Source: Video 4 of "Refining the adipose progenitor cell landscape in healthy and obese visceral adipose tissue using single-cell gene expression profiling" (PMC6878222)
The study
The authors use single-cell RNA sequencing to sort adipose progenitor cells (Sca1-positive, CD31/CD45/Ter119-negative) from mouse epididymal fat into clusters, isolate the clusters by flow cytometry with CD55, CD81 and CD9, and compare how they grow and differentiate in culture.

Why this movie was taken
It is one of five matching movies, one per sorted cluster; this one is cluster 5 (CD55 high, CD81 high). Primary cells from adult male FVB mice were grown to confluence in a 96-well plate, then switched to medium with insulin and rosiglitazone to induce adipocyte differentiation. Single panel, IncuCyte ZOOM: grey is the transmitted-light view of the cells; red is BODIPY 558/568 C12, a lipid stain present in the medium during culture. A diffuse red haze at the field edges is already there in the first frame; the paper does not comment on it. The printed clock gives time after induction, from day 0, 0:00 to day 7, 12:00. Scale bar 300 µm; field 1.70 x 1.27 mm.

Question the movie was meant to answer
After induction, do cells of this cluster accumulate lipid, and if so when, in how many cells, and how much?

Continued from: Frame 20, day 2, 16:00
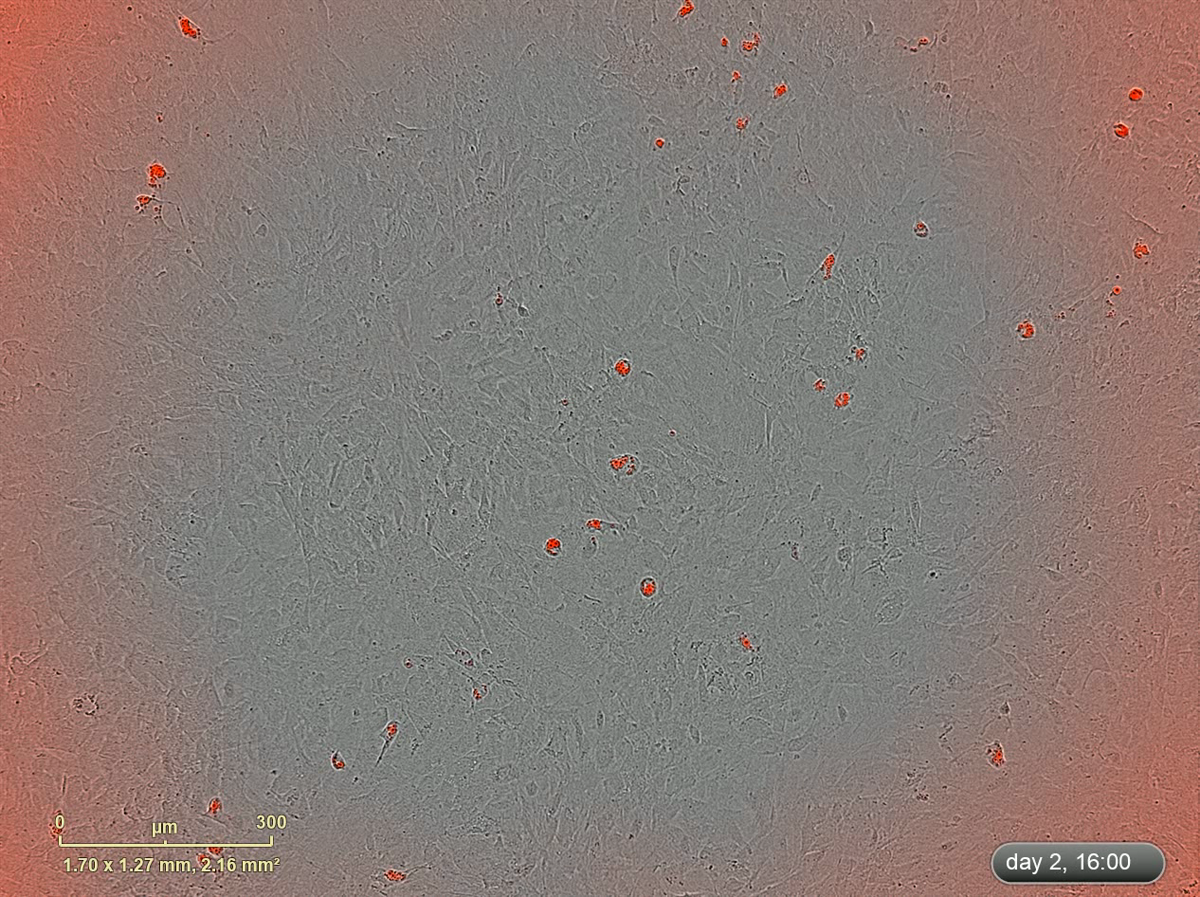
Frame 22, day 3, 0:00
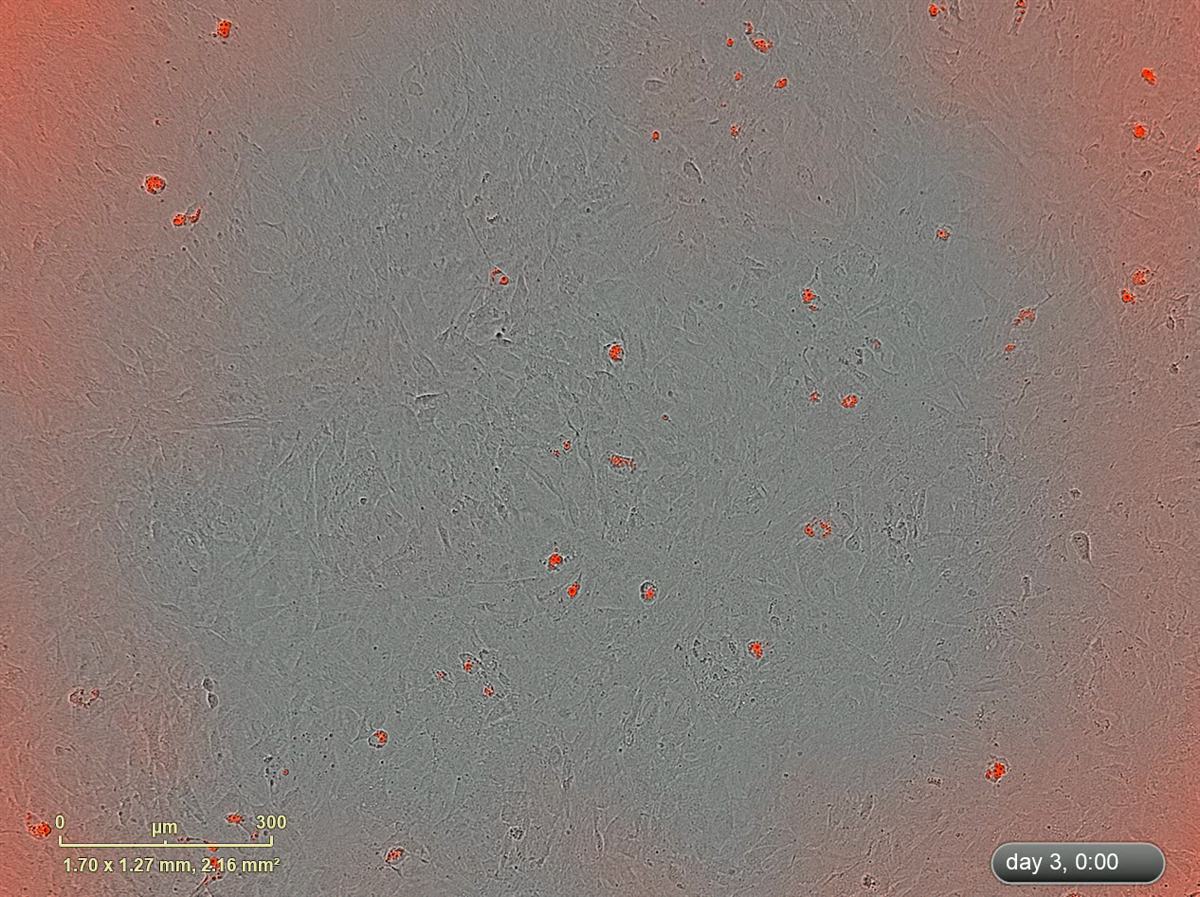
The progenitors keep filling with lipid, but few new cells join: BODIPY-marked sites are only slightly more numerous than eight hours ago. The clearest new responder, right of centre, first showed a faint ring of tiny puncta within four hours, then larger, brighter ones around a clear middle, probably the nucleus. Because the cell is still spread and the stain appears as many small spots that grow, this looks like new droplets filling with triglyceride rather than engulfed debris. A granular cell above centre likewise went from almost unstained to clearly marked.

Some responders are far from settled. One elongated, stained cell near the centre travelled roughly 100 µm in eight hours past a rounded neighbour that stayed put, and a previously round central cell has flattened and become angular, while a tailed cell at lower left rounded up. Shape and motility are thus probably still reversible while lipid builds. Most of the sheet remains fibroblast-like at 72 hours.

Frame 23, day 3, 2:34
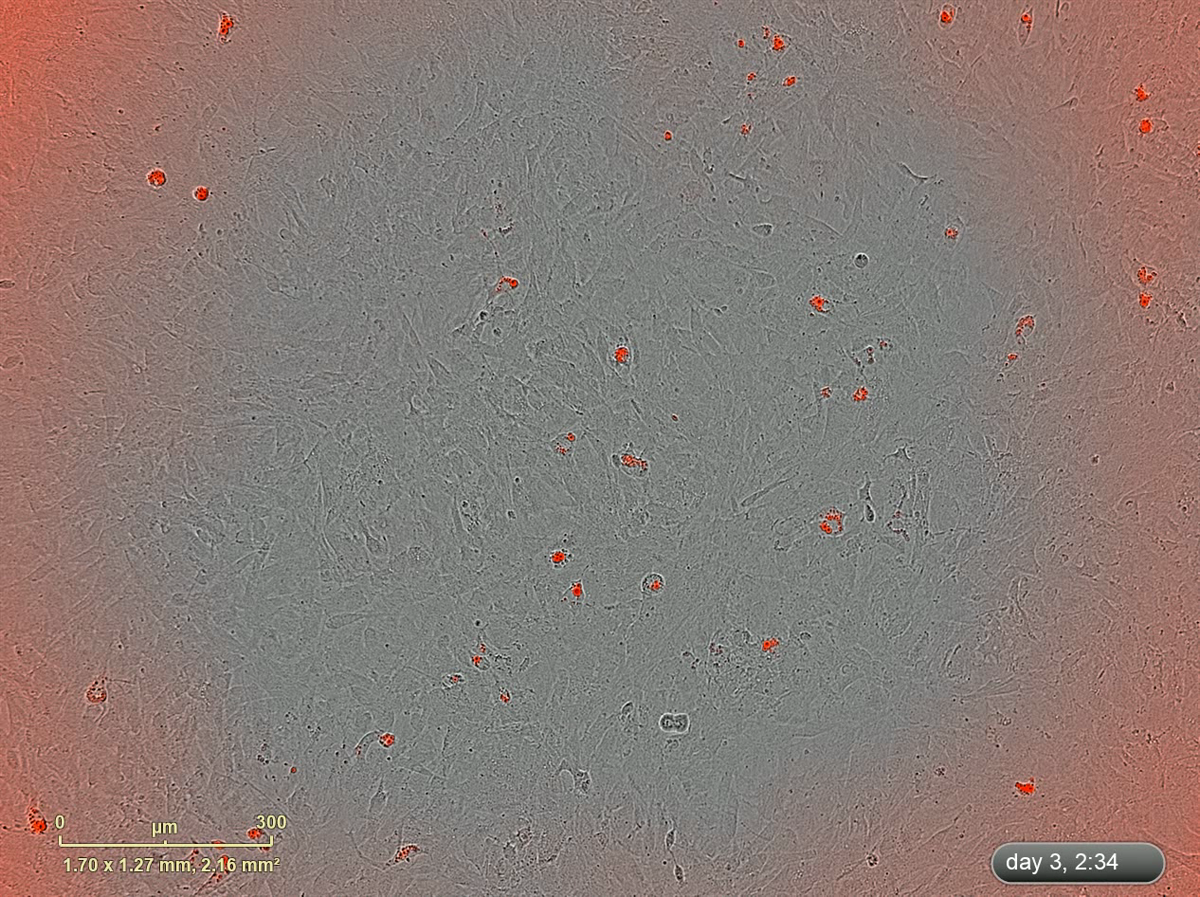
Some progenitors are probably still dividing three days after induction, while the lipid-storing minority holds its number. Below and right of centre, two rounded, unstained cells now sit pressed together, as sister cells do at the end of cytokinesis, and a single unstained round cell at upper right could be entering mitosis or detaching. At lower left, a joined pair of small unstained cells no longer stands out, perhaps daughters that flattened back into the sheet. Confluence has therefore probably not fully stopped the cell cycle in cells without visible lipid. In 3T3-L1 cells, division can precede differentiation, but nothing here shows these cells are heading that way.

Existing responders mostly reshape their stores. One at lower left has drawn its spread droplets into a compact ring around a clear middle, and another sits beside a curved process with puncta near its far end. BODIPY-marked sites have not clearly increased in number, so recruitment remains slow.

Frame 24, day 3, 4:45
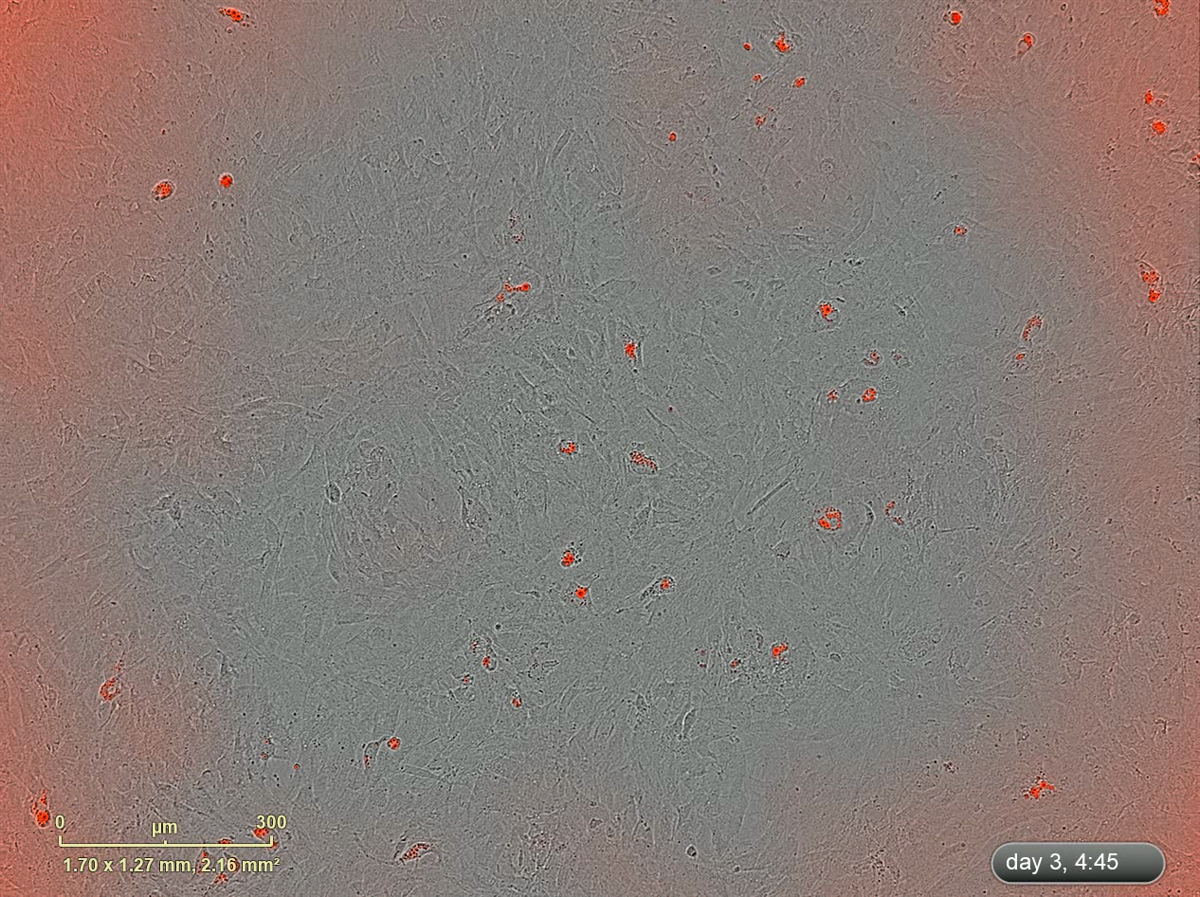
A few more progenitors are crossing into visible lipid storage, through granules that stain late. Right of centre, a cell carrying a crescent of dark granules with only faint BODIPY two hours ago now shows distinct stained puncta along the same arc, and a granular neighbour above it has also gained signal. This strengthens the idea that some granules are young droplets that become detectable as they load fatty acid, though focus could exaggerate the gain. The increase is only a few cells.

Existing responders keep changing shape. A round, weakly stained cell below centre has stretched into a spindle with its droplets towards one end, the lower-left ring cell has regained a process, and the lower-right one has spread its droplets into branches. Rounding is thus still not a final state.

The unstained pair has gone, with only spread cells nearby, as expected if daughters flattened after division; detachment remains possible, and the lone round cell's fate is unclear.

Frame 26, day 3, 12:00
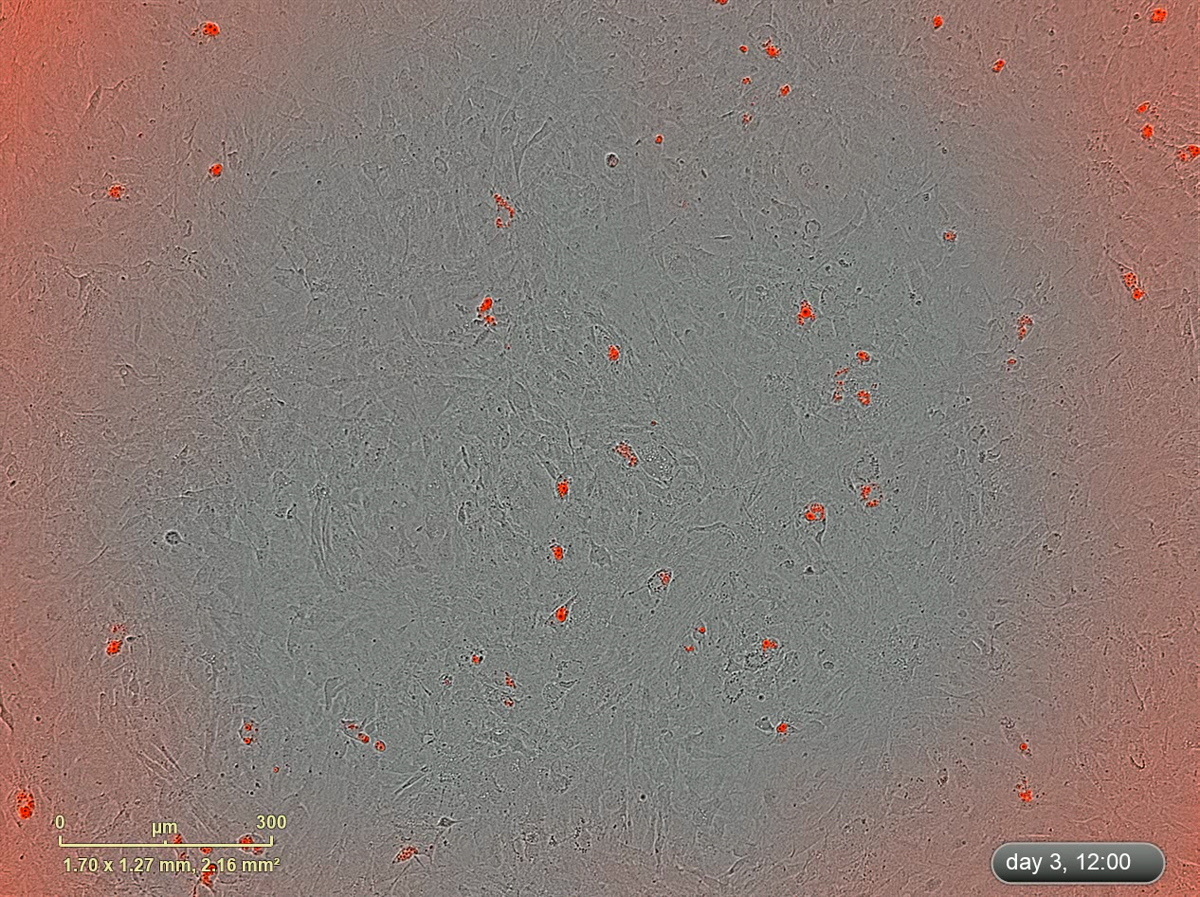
The progenitors continue to feed a slow trickle of new cells into lipid storage, and granules again come before detectable stain. The crescent-shaped cell right of centre has filled its arc over seven hours and now carries a ring of BODIPY-positive droplets, while a similar granular ring beside it is still unstained. Above centre, a granular cell with almost no signal has gained clear puncta, and a stained cell has emerged by the granular patch below and right of centre. These repeats favour a stepwise path in which small droplets form, then load enough fatty acid analogue to be seen, but many granular cells have yet to follow.

Responders are still motile: one near the centre moved about 60 µm past its neighbours, and a round one at upper left shifted and spread. Beside the branched lower-right responder, now a droplet cluster, a single stained sphere about 10 µm across has appeared some 65 µm away. It is smaller than the other lipid-bearing cells and lies within a spindle-shaped outline, so a large droplet carried by another cell or a shed fragment is at least as likely as division. Two unstained round cells elsewhere could be mitotic or detaching. Most of the sheet remains fibroblast-like.

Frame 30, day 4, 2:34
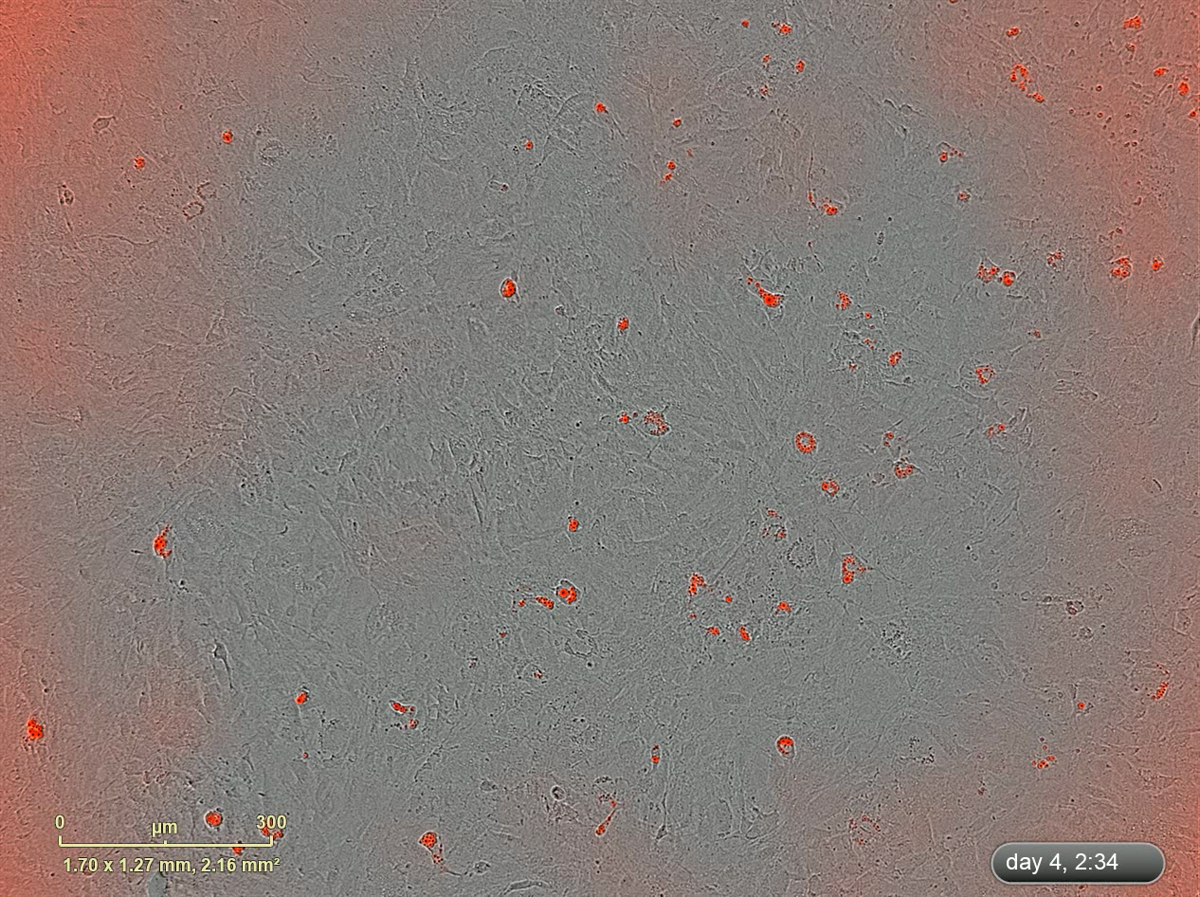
Progenitors are still entering lipid storage one by one, now at the fastest pace so far, and the granule-to-droplet sequence is clearer. The unstained granular ring right of centre probably separated from its crescent-shaped neighbour, tightened into a circle, and filled with BODIPY signal mainly between 92 and 98.5 hours. A granular arc near the lower-right margin also became stained. This fits triglyceride being added to pre-existing small droplets around a clear nucleus. Two granular cells at lower right stayed nearly unstained for at least six hours, so loading is delayed, or never comes, in some cells. BODIPY-marked groups rise from roughly 45 to 65–70 in 14.5 hours, some sharing a cell.

Responders remain plastic: one above centre rounded up, while another stretched into a tailed wedge, and several on the left moved tens of micrometres relative to neighbours. The lower-right droplet cluster and the small stained sphere beside it have moved apart to almost 100 µm, but the sphere has not grown, so it need not be a second lipid-storing cell. Most of the sheet remains fibroblast-like.

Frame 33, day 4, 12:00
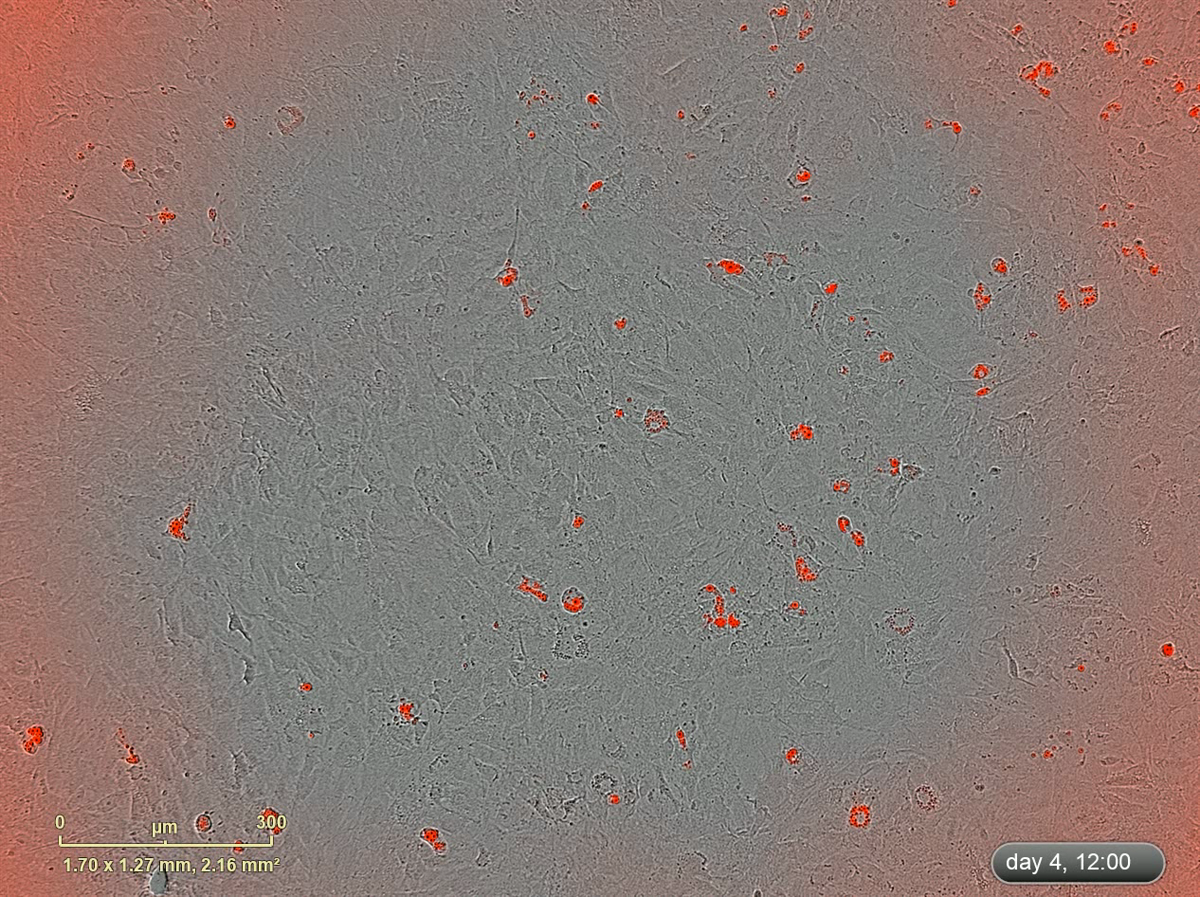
Progenitors that formed granules early are still loading them with lipid, and some of the slowest cells are now following. The two granular cells at lower right, nearly unstained in the last note, stayed so until about 104 hours and now show weak BODIPY signal in their rings of granules, so for them loading looks delayed rather than absent. Below them, a weakly marked ring has filled strongly around a clear centre, and signal has appeared in a few cells on the left. A granular cell below centre remains unstained. Total stained area grows by about a third in 9.5 hours, some of it perhaps from sharper focus, while BODIPY-marked groups rise by only about ten, so much of the gain lies within existing responders. They are still a scattered minority at 108 hours.

Lipid has not fixed cell shape or position. Right of centre, a stained cell lengthened into a spindle, and two bright bodies now lie along nearly the same axis. It may have divided while carrying droplets, but movement of neighbouring cells makes this uncertain. The tailed wedge above centre moved about 70 µm, while a spread cell near the right margin rounded up.

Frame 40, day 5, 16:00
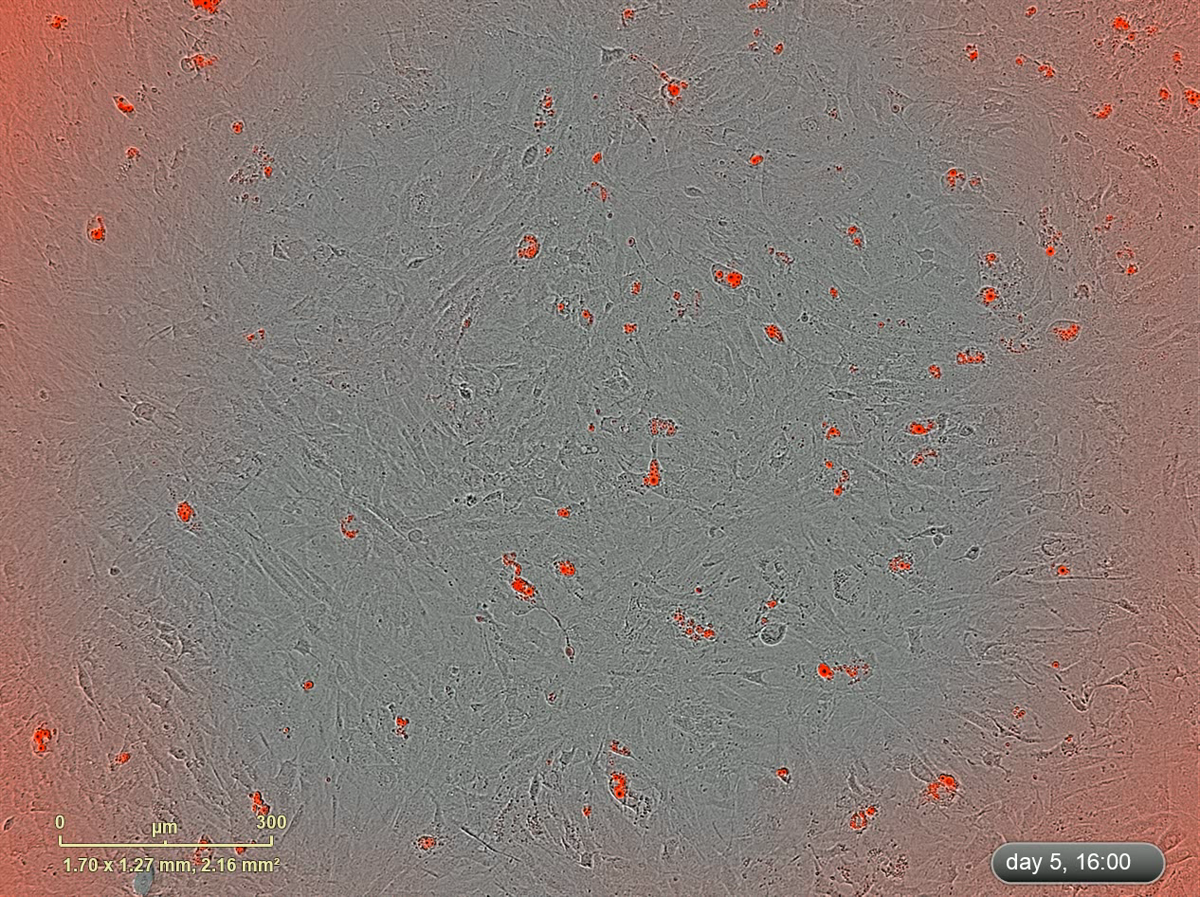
Lipid storage has slowed across the sheet, and most of the change lies in cells that already carried granules. Over these 28 hours BODIPY-marked groups rise only from about 75 to 85, and total stained area by about a tenth. Within that, single cells keep loading. The weakly stained ring right of centre had filled clearly by about 116 hours, and a granular neighbour above it followed between about 124 and 132 hours. The long-unstained ring at upper left showed faint puncta by about 120 hours, but a small stained cell then met it, so its later signal may be partly the neighbour's. In several older responders, compact signal has resolved into larger, separate droplets, consistent with triglyceride accumulation. Droplet fusion, which CIDE proteins drive in other adipocytes, is possible, but cell spreading or sharper focus could contribute.

Loading does not stop movement. One granular cell, if matched correctly, migrated roughly 200 µm to just below centre as it filled. A large, round, unstained cell beside lipid-bearing ones may be entering mitosis or detaching. Most of the sheet remains fibroblast-like, with no visible lipid.

